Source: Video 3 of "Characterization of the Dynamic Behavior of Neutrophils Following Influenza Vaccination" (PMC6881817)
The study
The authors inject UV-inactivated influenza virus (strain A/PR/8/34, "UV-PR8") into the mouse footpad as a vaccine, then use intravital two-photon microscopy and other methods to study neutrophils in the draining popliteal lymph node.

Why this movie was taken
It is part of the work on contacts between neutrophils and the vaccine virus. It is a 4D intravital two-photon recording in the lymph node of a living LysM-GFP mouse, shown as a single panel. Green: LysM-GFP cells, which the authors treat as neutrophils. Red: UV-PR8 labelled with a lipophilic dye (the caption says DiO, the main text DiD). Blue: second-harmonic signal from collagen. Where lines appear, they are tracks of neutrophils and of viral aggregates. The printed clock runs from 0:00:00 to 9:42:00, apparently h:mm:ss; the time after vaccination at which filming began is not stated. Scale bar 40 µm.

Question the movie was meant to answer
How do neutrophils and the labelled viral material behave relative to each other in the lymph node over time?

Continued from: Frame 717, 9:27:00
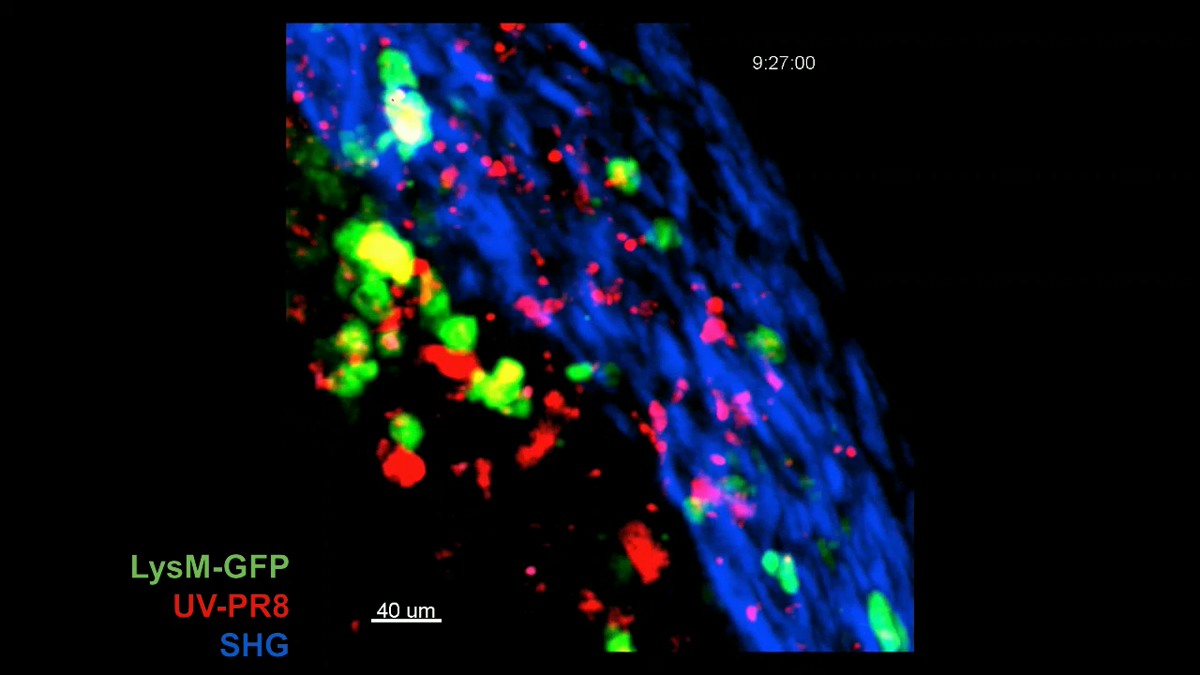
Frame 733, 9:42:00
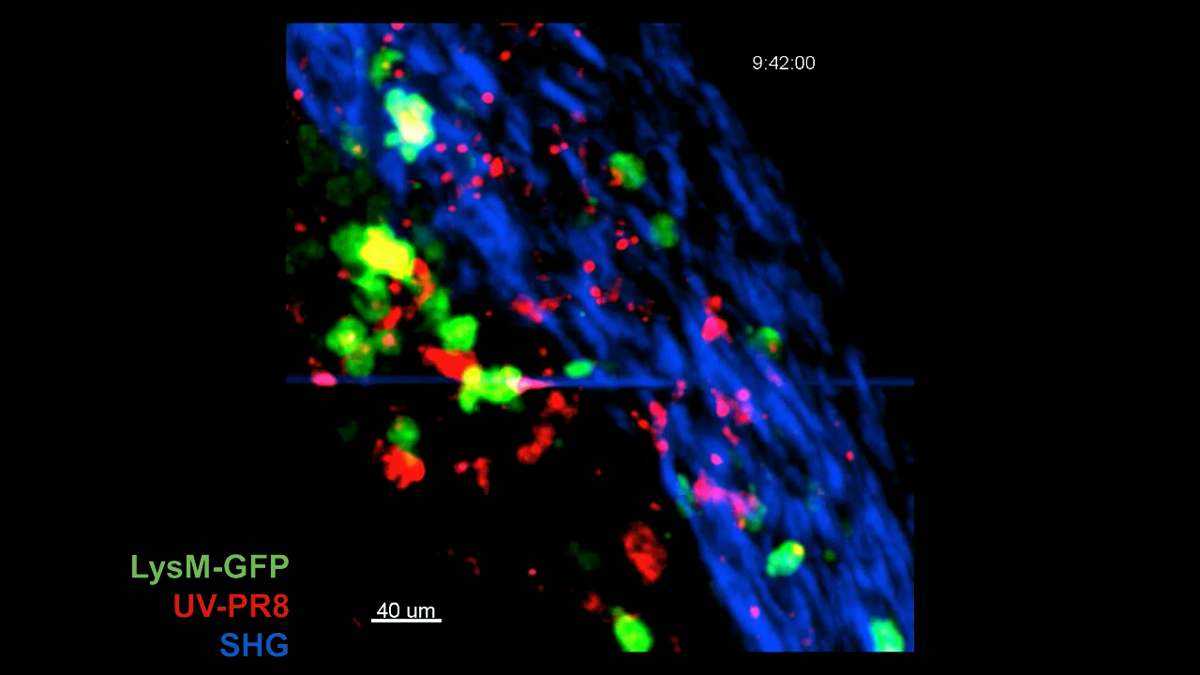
The LysM-GFP body beside the compact deposit loses much of its concentrated viral overlap as it flattens along the deposit. Its upright lobe stays strongly overlapped to 9:33, then dims and folds down by 9:42, while overlap remains where the body touches virus. This weakens the case for a retained load, though the virus may have rotated or shifted in depth. The last flash crosses here too late to show a response.

In the capsule, the proposed carrier's virus shifts from within the GFP outline to its edge, so surface attachment is now as likely as uptake. Deeper along the capsule, two GFP lobes draw into one rounded body by 9:30, with a viral spot at its margin. The lobe on the tracked cell's partner separates by 9:39 with small viral specks; it may be the tracked cell, but its identity remains uncertain.

The compact deposit and the cluster's virus-rich core persist, while the angular mass now covers only about half the area it had at the start. By the end, neutrophils mostly revisit anchored virus, with only small loads plausibly carried.

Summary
In this draining node, most UV-PR8 is held in place while LysM-GFP cells, probably mostly neutrophils, visit it repeatedly. At 0:00 virus is already scattered along the capsule and concentrated in deeper masses, probably held by macrophages. GFP cells crawl between deposits at roughly 2–5 µm/min, press or spread over them, pause and leave; one goes from the angular mass at 1:18 to a capsule deposit by 1:42 and to the inner edge by 2:12. Another stays on a curved deposit until about 1:42, then comes away with most of the virus left behind. In the outer capsule, one tracked cell is joined by a viral speck at about 1:40 and advances with a viral load in bursts from about 2:40 to 6:51. At the deep margin a cluster about 50–60 µm wide condenses and loosens for over five hours. It then settles into a core whose viral overlap grows from about 150 µm² at 5:30 to 700 µm² by 7:30–8:00. The tissue itself slides about 50 µm in the first 3.5 hours, and the main masses move with it.

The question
The movie answers partly. It shows clearly that the two move differently: GFP cells approach, contact, leave and revisit virus, while large deposits remain anchored relative to surrounding tissue (1:30, 3:03, 5:00). It also supports transport of small loads. The tracked cell and virus travel about 25 µm together between 2:45 and 3:03 and again between 4:30 and 4:42. Twice, at 3:15–3:42 and 4:39–5:00, the cell crosses another viral body and leaves one particle behind while keeping one, so it carries a load but not certainly the same one throughout. Internalisation is not proven, because attachment or overlap in depth could look similar. Nothing here establishes clearance, the virus's fate, or that every GFP body is a neutrophil.

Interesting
First, virus may be gathered into the deep cluster. Its viral overlap rises several-fold after 5:30, while a loose deposit beside it falls from over 500 µm² at the start to under 100 µm² by 7:00 and the compact deposit keeps its area. Neutrophils may be collecting pieces of it; depth drift and overlap in projection compete. Confidence is low to moderate. Neutrophil depletion, with full-volume measurement and a second viral label, would test this.

Second, the deep virus-filled body loses all its GFP between 6:36 and 6:45 while its virus stays, with no GFP cell seen leaving. This could be a dying cell leaking GFP, or a cell moving out of depth. In another vaccination model, sinus macrophages that take up adjuvant die and are lost (PMC6262026). Confidence in the loss is high, in its cause low. A death dye and macrophage labelling would separate these.

Third, the clusters here never become full swarms. In the same study's swarm recording, LysM-GFP cells build a dense patch roughly 100 µm across within about half an hour; here the patch repeatedly loosens, even after a flash at 4:21 crosses it. Either the trigger is weak and local, or most attractant sources are already spent. Confidence is low, since the time after vaccination is unknown and several flashes could add injury signals. Matched early and late recordings, with an attractant receptor blocked, would test it.

